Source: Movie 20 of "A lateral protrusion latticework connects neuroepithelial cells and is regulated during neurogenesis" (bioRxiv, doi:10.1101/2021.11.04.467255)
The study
The authors label scattered cells in the neuroepithelium of the chick embryonic spinal cord and film the membranes of their apical endfeet (the cell ends at the fluid-filled lumen) in living tissue explants, to describe cell protrusions at and just below the apical surface.

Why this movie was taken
Most of the films in the study are short, with images every few seconds. Here the interval was lengthened to reduce photobleaching and possible light damage, so that the endfeet could be followed for longer. The neural tube was electroporated at stage HH10-12 with the membrane marker pm-eGFP (shown in grey) and explants were filmed at HH17-18, with no drug treatment described. Labelling is mosaic, so unlabelled cells between the bright ones are not seen. Single panel, viewed en face from the apical side; each frame is a maximum intensity projection of deconvolved optical sections. One image per minute, clock printed from 0 to 60 min. No scale bar in the frames.

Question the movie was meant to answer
How do the membrane outlines and protrusions of the labelled endfeet behave over one hour?

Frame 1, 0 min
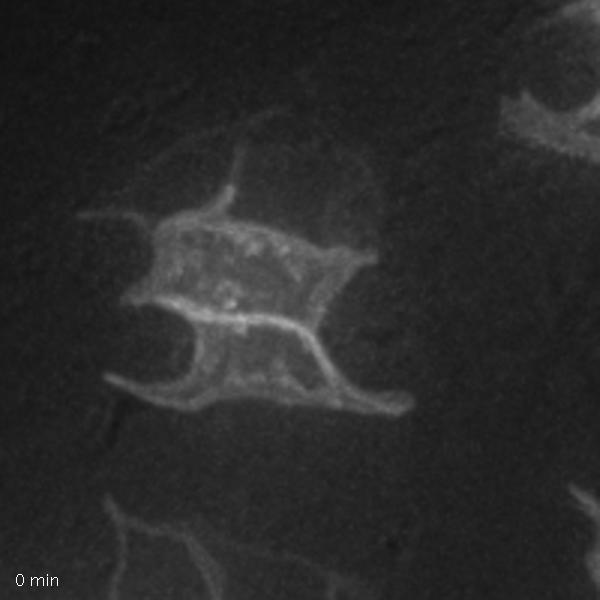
The chick spinal cord at this stage is a pseudostratified neuroepithelium, whose elongated progenitors each send a narrow endfoot to the lumen. In this tissue, cadherin junctions linked to a contractile subapical actomyosin cable join the endfeet into a continuous sheet (PMC5653239), which must hold together while nuclei shuttle, cells divide and newborn neurons withdraw. pm-eGFP marks the plasma membrane of scattered cells, so this hour-long recording can show whether endfoot outlines hold or remodel, and how long their protrusions last.

Two brightly labelled endfeet lie side by side, and their common border is the brightest membrane, as expected where two labelled membranes abut. Their other sides curve inward, probably around rounded neighbours, so the dark surroundings are likely tissue rather than empty space. Fainter arcs beyond the larger cell close into endfoot-sized outlines with a line between them, so they are probably dimly labelled neighbours; a thin subapical sheet is less likely.

Both cells already carry protrusions. The larger endfoot sends one thick-based process onto the line between two dim outlines and a finer one from a nearby corner, while the smaller endfoot is drawn out at its corners into long arms, probably running between or beneath neighbours. Puncta and a small ring within the larger endfoot could be microvilli, apical folds or vesicles; one frame cannot tell.

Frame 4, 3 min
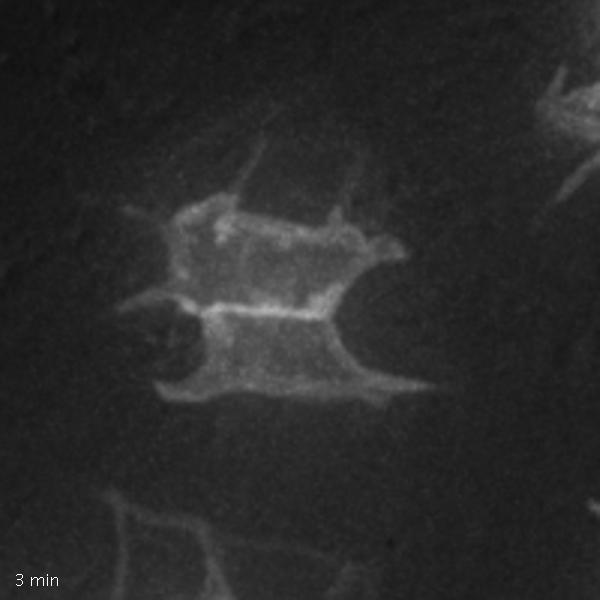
The two endfeet keep their shared junction while remodelling almost everything around it, which suggests that stable adhesion and protrusive activity are controlled separately within one cell. The common border stays bright and continuous but straightens, perhaps under actomyosin tension. At the start its bright signal also ran down one side of the smaller endfoot; that stretch dims within a minute, perhaps because an overlapping process from the larger cell withdrew.

Protrusions turn over within minutes, a pace that fits actin assembly and disassembly. On the larger endfoot, the thick base of the first process shrinks to a low peak, leaving only the faint line beyond it, as expected if that line is the border between two dim neighbours rather than part of the process. A second faint line meets the same free edge by 2 min, where another dim outline begins, and a short spike from the larger cell sits at its foot by 3 min. One corner broadens into a small lobe. The smaller endfoot shortens one arm as the opposite arm's blunt tip becomes a fine point.

Internal puncta change every minute, too fast to track at this interval, so microvilli, membrane folds and vesicles all remain possible.

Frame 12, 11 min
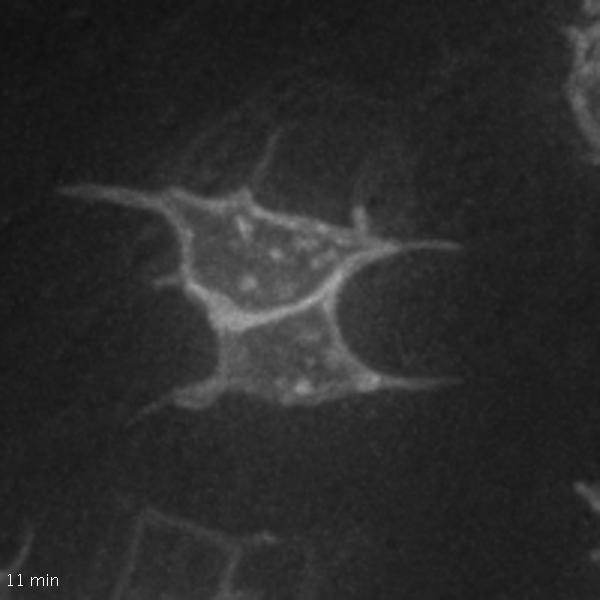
The endfeet send out long, filopodium-like processes that can come close to those of cells that are not their neighbours. From one corner the larger endfoot shoots out a very thin process, about as long as the endfoot is wide by 6 min. At 7 min it has shortened by about half, while a brightly labelled endfoot some distance away extends its own process toward it, so the two tips lie within about a fifth of an endfoot width. Both withdraw over the next two minutes, so any contact was brief and the projection cannot prove it. A moderate process stands at the larger cell's corner again by 9-11 min, and the smaller cell's arms also retract and re-extend.

The larger endfoot changes shape without losing outlined area: its corners draw out into tapered arms while its shared junction bows into the smaller cell. The earlier straightening was therefore transient, and the balance of cortical tension or pressure across the border probably shifted. The border briefly appears as two parallel lines at 7 min, consistent with a tilted or overlapping contact, yet the cells stay joined.

At the middle of its free edge, the larger cell raises a bright process again at 6 min and withdraws it by 8 min. The faint line beyond stays, as a border between two dim neighbours would, and the dim outlines change shape slowly around it.

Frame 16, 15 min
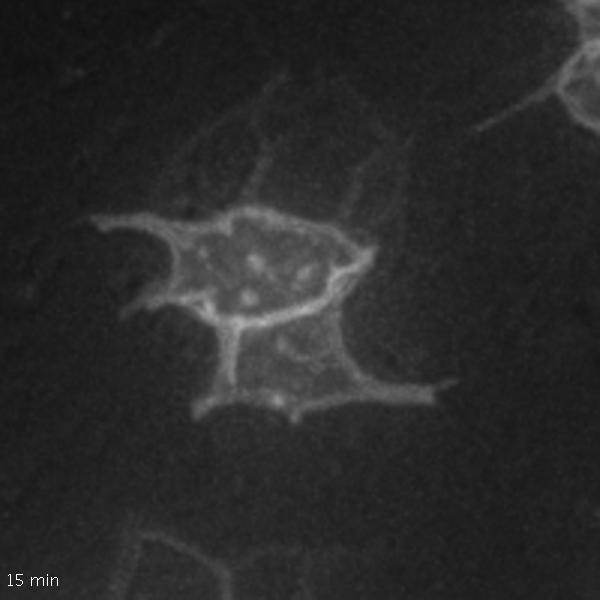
Protrusions are being withdrawn at some corners and sent out from others, while the shared junction holds. The larger endfoot pulls in the long arm at one end of the junction by about 13 min, leaving a blunt corner. On its opposite side a short spike becomes a long, thin process at 13-14 min, then shortens again by 15 min. The smaller endfoot keeps one arm as a stub while the other thickens, ending in a blunt tip with a fine extension; on its far edge a small spike appears at 12 min, is gone by 13-14 min, and returns as a stub by 15 min. A neighbouring endfoot extends a straight process, about half the larger endfoot's width, within the last minute, so this activity is not unique to the pair.

Bright membrane again runs from the junction down one flank of the smaller endfoot, forming a bar by 15 min. This is compatible with an overlapping process from the larger cell, although a fold is possible.

Beyond the larger cell's free edge, the faint line runs from the middle of that edge out to the faint outer arc, closing a complete dim outline on one side. This fits a border between two dimly labelled endfeet; the larger cell sends no bright process along it in this interval.

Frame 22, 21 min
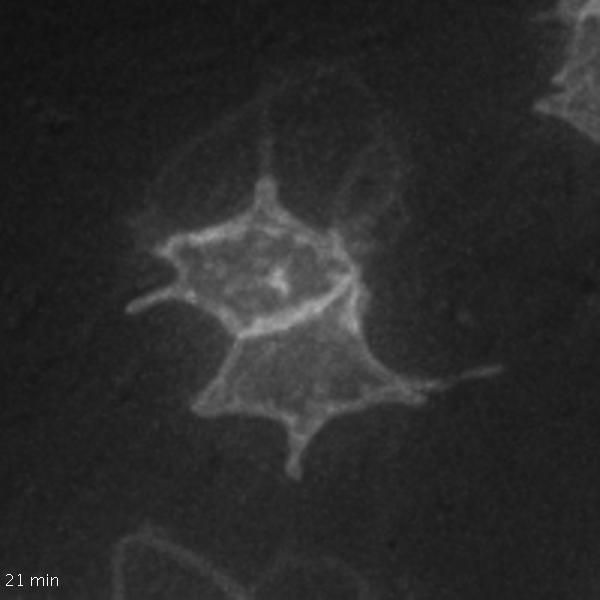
Both endfeet are turning sites of protrusion into new corners, so protrusive activity and outline shape now appear linked. The smaller endfoot's far edge carries only a stub at 15 min, sends out a slender process by 16 min, and keeps it while the base broadens into a pointed corner flanked by inward-curving sides; its outlined area rises by roughly a fifth. The larger endfoot's rounded free edge likewise draws to a peak at 18 min, and from 19 min a bright process rises from that peak along the faint line between two dim neighbours. The peak thus sits where three cells meet, and the process grows along its neighbours' shared border; membrane may be anchored or pushed out there while cortical tension pulls in the sides.

Elsewhere turnover stays fast: the larger cell's long upper arm is largely withdrawn by 19 min, and the smaller cell's lateral arm shoots out a long, fine process within the last minute.

The bright bar on the smaller endfoot's flank broadens at 16-17 min, thins at 19-20 min into a line running smoothly on from the junction, and is gone by 21 min, while a similar streak comes and goes on the opposite flank. Short-lived processes of the larger cell crossing the junction's ends would explain both, though folds remain possible. The junction itself holds.

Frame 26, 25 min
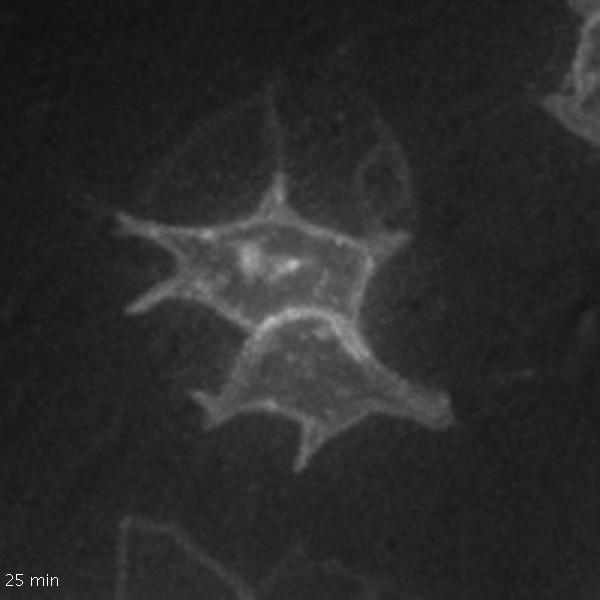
The mechanical balance across the shared junction has reversed, yet adhesion holds. The border, bowed slightly into the smaller endfoot at 21 min, straightens by 22 min, then within the last minute arches into the larger one. The smaller endfoot probably gained relative pressure, or tension along the border fell; a single frame cannot show whether this lasts.

The bright streak on the smaller endfoot's flank lengthens into a bar by 23 min, persists, and by 25 min runs smoothly into the arched junction. At 22 min a faint flap of membrane lies beside it, strengthening the idea of a process from the larger cell overlapping its neighbour, and the pair's contact may have extended around that corner.

Corners keep remodelling: the larger endfoot draws out a long arm at one corner and a new spike at the opposite one. The smaller endfoot's fine lateral process is gone by 22 min, but a faint thread is back at 24 min, leaving only an outlying piece at 25 min; the arm beneath it tapers, then broadens to a blunt, flared end. On the larger cell's free edge, the bright process still stands on the border between two dim neighbours, and its long arm leaves from where the outer edge of one of them meets the cell. Protrusions thus recur where cells meet.

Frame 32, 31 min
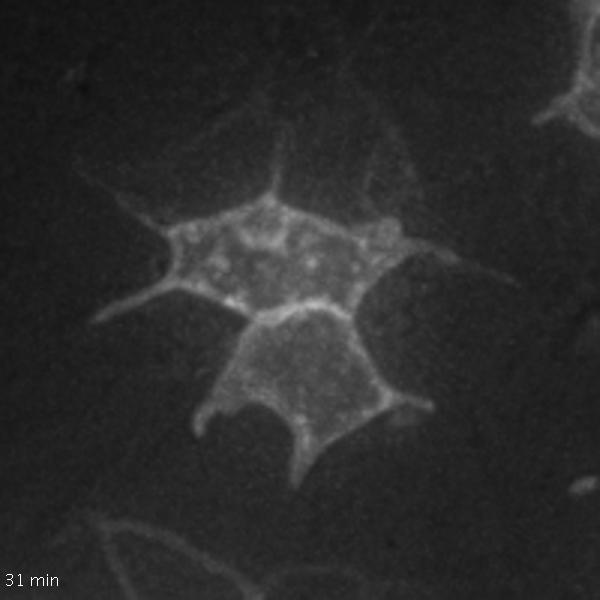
The junction's bow into the larger endfoot has lasted the whole interval, though its depth fluctuates, so the mechanical reversal was more than a one-minute flicker. Contact at the junction's edge is less stable: the bright bar on the smaller endfoot's flank shortens from 29 min and is gone by 31 min. My suggestion that the contact had extended around that corner therefore fails as a lasting change; a transient overlapping process still fits.

The larger endfoot redistributes its protrusions. One corner spike lengthens from 28 min into a very long, thin process, and a rounded membrane loop, perhaps a ruffle, appears at its base. On the opposite side, one broad arm narrows to a thread while the arm below shortens, then grows out straight. The bright central process withdraws by 26-27 min and its corner rounds off, while the faint line beyond stays in place, which fits a border between two dim neighbours; only a low peak is back by 31 min. Corners thus seem to persist as protrusion sites while individual processes turn over.

The smaller endfoot's flared arm thins and shortens, and its opposite corner becomes a curved hook. The edge between hook and far corner curves in more deeply, perhaps around a rounded unlabelled neighbour.

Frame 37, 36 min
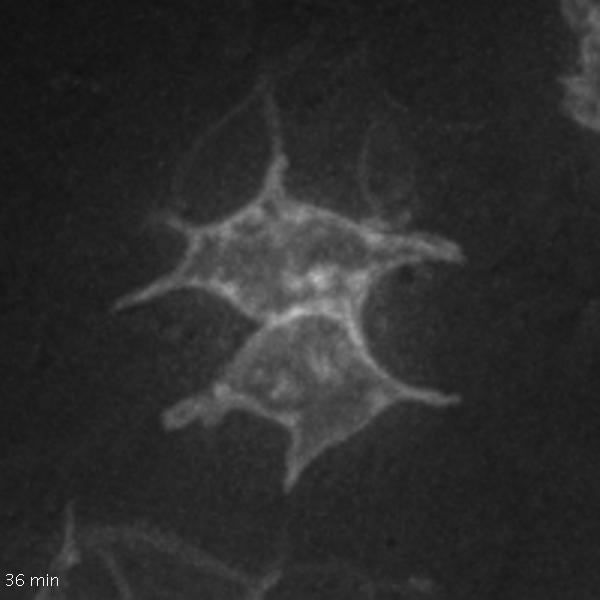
The larger endfoot is converting fine, exploratory processes into sturdier corners. Its very long thread beside the membrane loop has largely withdrawn by 32 min, and the arm left behind broadens until two edges run along it. Where two dim neighbours meet its free edge, the edge rises steadily into a tapered peak, and by 36 min a bright process again runs out along their shared border.

The bright bar on the smaller endfoot's flank returns by 32 min, then shortens and weakens after 34 min. Repeated return to one place suggests a favoured overlap site. The junction flattens at 33-34 min before arching again, so the pressure or tension difference fluctuates while adhesion holds.

The smaller endfoot swings its hook outward into a blunt arm, and the adjoining notch becomes shallower, perhaps as its unlabelled neighbour deforms or shifts. Its far corner tapers toward a dimly labelled endfoot that is not its direct neighbour, and from 35 min that cell's nearest corner sends a faint process back along the same line, with a gap still between the tips.

Inside the larger endfoot, a bright patch near the junction lasts from 32 min while changing shape, so some internal membrane is longer-lived than the earlier puncta suggested; clustered microvilli, apical folds or vesicles are all possible.

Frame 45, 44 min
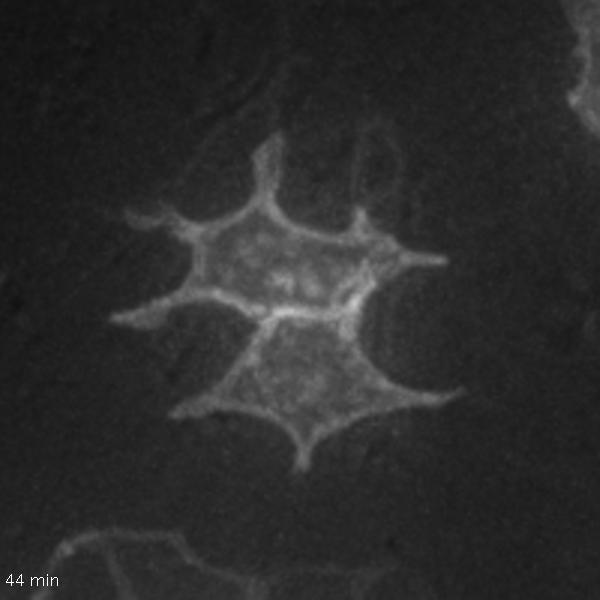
Both endfeet become more star-shaped as their edges pull inward between protruding corners, consistent with cortical tension or pressure from neighbours. The larger endfoot's free edge beside the central process goes from convex to concave by 41 min, and each hollow faces one dim neighbour. Its outlined area does not measurably fall, so this is a change of shape rather than clear apical shrinkage.

The junction's arch is still deep at 37 min but has collapsed by 39 min, and the border then stays nearly straight, so the pressure or tension difference has largely evened out. The flank bar shortens as a broad bright patch gathers at that junction end, thins to a sharper line by 43 min, then sends out a short stub, again suggesting overlap or tilt.

Protrusions keep swapping forms. The larger endfoot's lower arm thickens, shortens by 41 min, swells into a lobe at 42 min, becomes long and thin at 43 min, then lobed again by 44 min. The sturdier arm opposite narrows again, so that thickening was reversible. The central process is long and tapered at 39-40 min and shortens to a blunt, broad end by 44 min, while the dim neighbours' outlines beyond it stay put, as expected if they belong to other cells. The smaller endfoot's far process also stays short, and the dim process that had faced it is gone by 38 min. The longer-lived internal patch disperses after 37 min.

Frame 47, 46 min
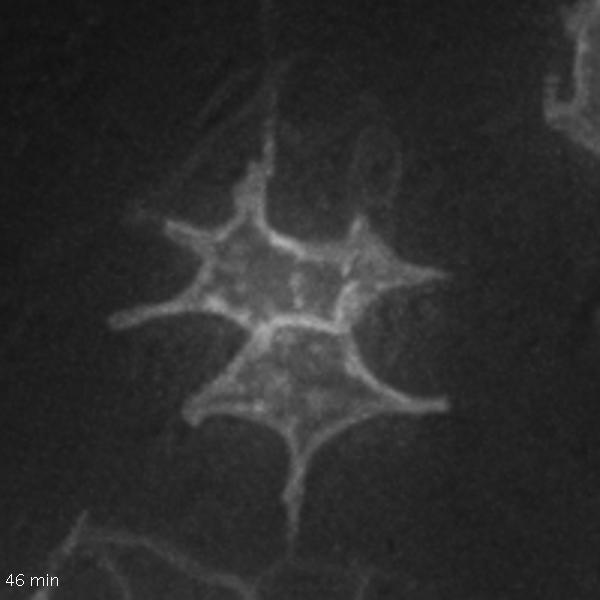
The endfeet switch protrusions from blunt to exploratory forms within a minute or two. The larger endfoot's blunt central process splits into small lobes at 45 min, then by 46 min tapers into a fine shaft that runs out along the border between two dim neighbours. The smaller endfoot's far stub lengthens mostly in the last minute into a long process whose fine tip reaches the outline of a dim endfoot that is not its direct neighbour. Contact is possible, but the projection cannot establish it.

The larger endfoot retracts one upper arm after a brief beaded extension, while the arm below loses its lobe and becomes a straight rod. Its opposite corner fills into a triangular web between two spikes, with a bright line along the inner side. That line may be the apical border, with a thin, probably branched-actin-based sheet outside it. One spike stands where a small, oval dim endfoot meets the larger cell, again a meeting point between neighbours.

The shared junction arches into the larger endfoot again by 45 min, so its mechanical balance still fluctuates while adhesion holds. The stub on the smaller cell's flank disappears, as expected of transient overlap.

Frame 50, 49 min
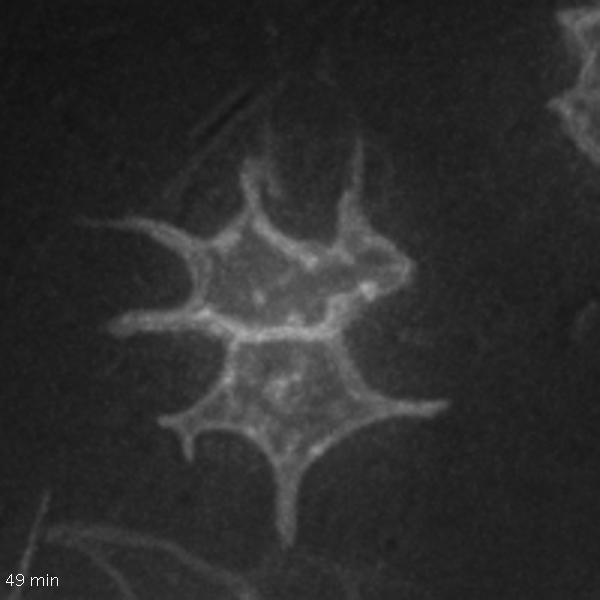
The larger endfoot is rebuilding one corner while the shared junction holds, probably by merging a protrusive sheet with its apical outline. The bright line that had closed off the triangular web breaks up, and by 49 min the cell's interior runs on into a blunt corner edged by membrane. That line was therefore not a fixed apical border, as I had suggested: either the border moved outward or a fold flattened.

From 48 min a bright spike grows from this corner along one side of the faint oval outline already there at 46 min. If that oval is a small, dim endfoot, the spike is being steered along a border between neighbours, as the central process is. The central process forks at 47 min, tapers, then blunts again.

The smaller endfoot's hook becomes a two-pronged tip in the last minute. Its far process briefly opens into a narrow loop at 47 min, its tip at the dim endfoot's outline, then thickens into a rod. At 48 min the dim cell's edge peaks up to meet the tip, so the two cells probably touch, although depth is hidden.

The junction's arch flattens by 47 min and stays nearly straight. A membrane ring beside one end fills in and disperses by 49 min, perhaps a ruffle.

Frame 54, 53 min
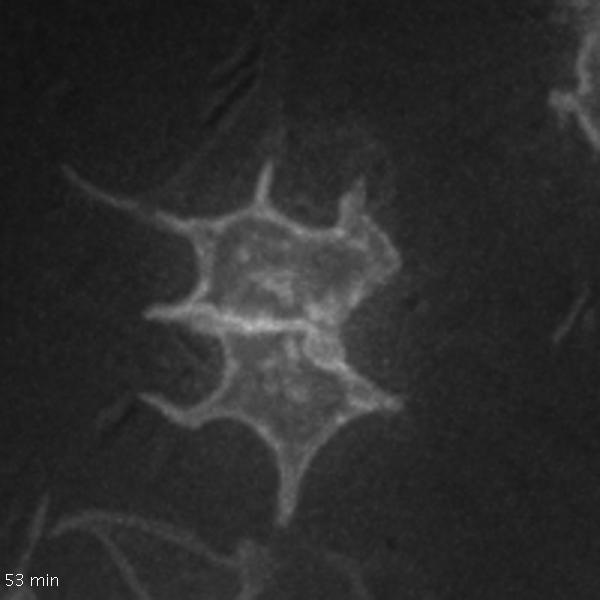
The larger endfoot probably pushes a membrane lobe over its neighbour from one end of the shared junction, while the junction itself holds nearly straight. A bright bar appears down the smaller endfoot's flank at 52 min and by 53 min has rounded into a lobe with its own outline. That shape favours a small sheet-like process over a simple fold, though the projection cannot show which cell owns it or its depth.

The larger endfoot's rebuilt corner remains labile: it sharpens at 50 min, rounds into a broad lobe, then becomes angular again. Its spike shortens and thickens after 51 min while faint membrane stays visible beyond it, as expected if that membrane belongs to a dim neighbour. At the opposite corner, the arm alternates between blunt and tapered before shooting out a very long thread in the last minute.

The smaller endfoot keeps its two-pronged tip until 52 min, then resolves it into one curved arm, while its opposite arm shortens. Its far process meets the dim endfoot's corner again at 52 min and has drawn back from it by 53 min, so such encounters recur at one site.

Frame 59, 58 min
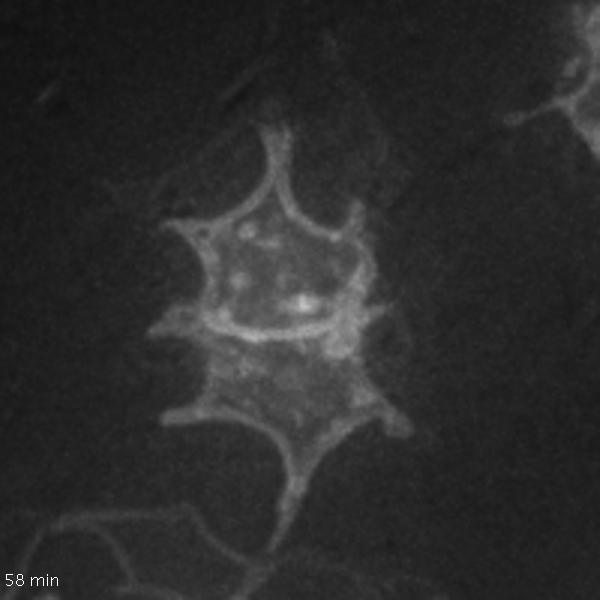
The larger endfoot blunts the corner it had rebuilt but does not lose it, while the shared junction stays continuous. A line crosses the cell inside this corner at 54 min only. The outer edge rounds and retreats by roughly a tenth of the endfoot's width by 56 min, staying well outside the line's position, so the line did not mark where the border would settle; a transient apical ridge or fold fits better.

The presumed overlapping lobe collapses to a bar within a minute. Membrane then gathers at the same junction end on the larger cell's side, and at 58 min a patch spans the border with a short outward spike. This site is therefore repeatedly protrusive. The junction now bows into the smaller endfoot, so the mechanical balance has swung back.

The long thread withdraws mostly between 54 and 56 min, while the central process lengthens and thickens along the border between its dim neighbours and pulls the free edge into a peak. A neighbouring endfoot shoots out a long process by 57 min and largely retracts it by 58. A dim endfoot raises its own short process at 55-56 min. The smaller cell's far process shortens, then extends to that cell's corner by 58 min, a probable contact.

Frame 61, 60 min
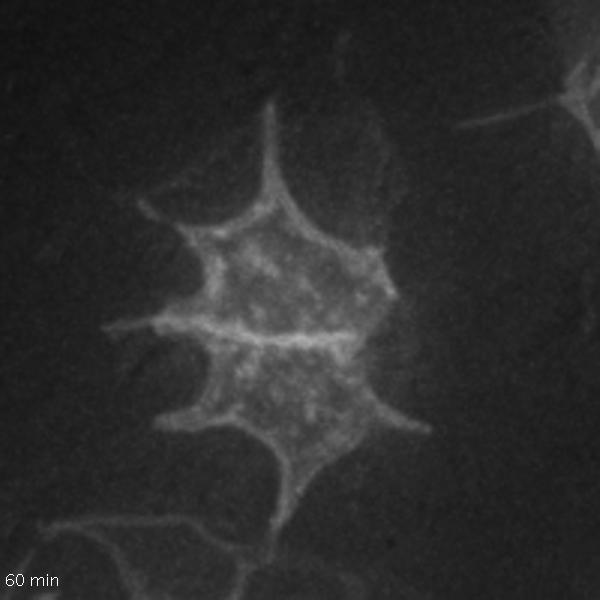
The larger endfoot pushes its blunted corner out again, so that retreat was reversible. By 59 min the membrane patch at the junction's end is gone, and the cell's edge bulges into a point continuous with the shared border. By 60 min this side is angular, with a dim edge between corner and junction. The patch may have been folded or overlapping membrane that spread back out, though the projection cannot show this.

The central process bends and tapers, then straightens into a fine shaft, while the arm at the junction's other end forks before extending a thin tip. The smaller endfoot's far process thickens at 59 min and runs past the dim endfoot's corner along its border, then shortens by 60 min with its tip still at that corner. The two cells thus appear in touch in the last three frames, unless they pass at different depths. A neighbouring endfoot loses its process, then sends out a longer one within a minute.

The junction flattens somewhat but has stayed continuous for the hour. Lasting adhesion thus coexists with minute-scale protrusion and a labile outline. Protrusive activity has not visibly waned, and both outlines end larger than they began, the smaller endfoot's by nearly half.

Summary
Neuroepithelial progenitors must keep their endfeet joined at the lumen while their outlines remodel. In this tissue, cadherin junctions linked to a contractile actomyosin cable provide that hold (PMC5653239). Here, two adjacent endfeet brightly marked by pm-eGFP share a continuous border from 0 to 60 min, while protrusions elsewhere extend, taper, fork and retract within one to a few minutes, a pace that fits actin turnover.

The border is nonetheless mechanically labile. It bows into the smaller endfoot by 11 min and again slightly at 21 min, arches into the larger one from 25 min, is nearly straight after 39 min apart from a brief arch at 45-46 min, then bows back by 58 min. Cortical tension or pressure differences probably drive this.

Protrusion sites also become corners. The smaller endfoot's far stub at 15 min becomes a pointed corner by 21 min and a long arm by 49 min, and both cells end up star-shaped. Faint closed outlines beyond the larger endfoot are most likely dimly labelled neighbours, and its central process repeatedly grows along the border between two of them.

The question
The labelled outlines remodel continuously, but the endfeet stay joined and protrusive throughout. The movie answers this clearly for one pair and partly in general. The shared border persists in the frames at 0, 15, 36, 49 and 60 min, while the free edges become concave between corners and the pair's combined outlined area grows by about 30%. Protrusion sites outlast individual extensions. The central site on the larger endfoot carries a bright process at 0, 6, 19-25 and 32-60 min but none at 8-18 or 27-30 min, and a very long thread present at 53 min has mostly withdrawn by 56 min. Some processes approach cells that are not direct neighbours: two tips nearly meet at 7 min, and the smaller endfoot's far process repeatedly reaches a dim endfoot from 46 min. Other labelled endfeet also send out processes at 15, 57 and 60 min. One-minute sampling misses faster events, and mosaic labelling and projection leave depth and true contact unresolved.

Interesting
1. Both endfeet enlarge, the smaller by nearly half and the larger by about a fifth, in steps rather than steadily. They could be dilating apically in interphase; chick spinal neuroepithelial cells instead constrict into mitosis and dilate again after division (PMC10570144). Subapical membrane could also inflate the outline. I am fairly sure of the larger outlines, but not that junction-bounded area grew. Co-labelling ZO-1 and nuclei and measuring junction-bounded area would test it.

2. Protrusions recur at corners, and where dim neighbours reveal it, those corners are points where several cells meet. Such vertices could concentrate actin regulators or provide gaps for extension. I am fairly sure of the vertices on the larger endfoot's free edge, but they are unseen elsewhere. Labelling all junctions with a second marker, alongside an actin reporter, would test this.

3. A bar or lobe repeatedly appears on a flank of the smaller endfoot, at one end of the shared border at 15-20 min and at the other end at 22-29, 32-35 and 52-54 min. It could be a process of the larger cell overlapping its neighbour, perhaps probing or reinforcing contact, or merely a fold. I am sure it recurs, but unsure of its cause. Labelling the two cells differently and imaging in three dimensions would assign ownership; inhibiting Arp2/3 would test whether branched actin is needed.

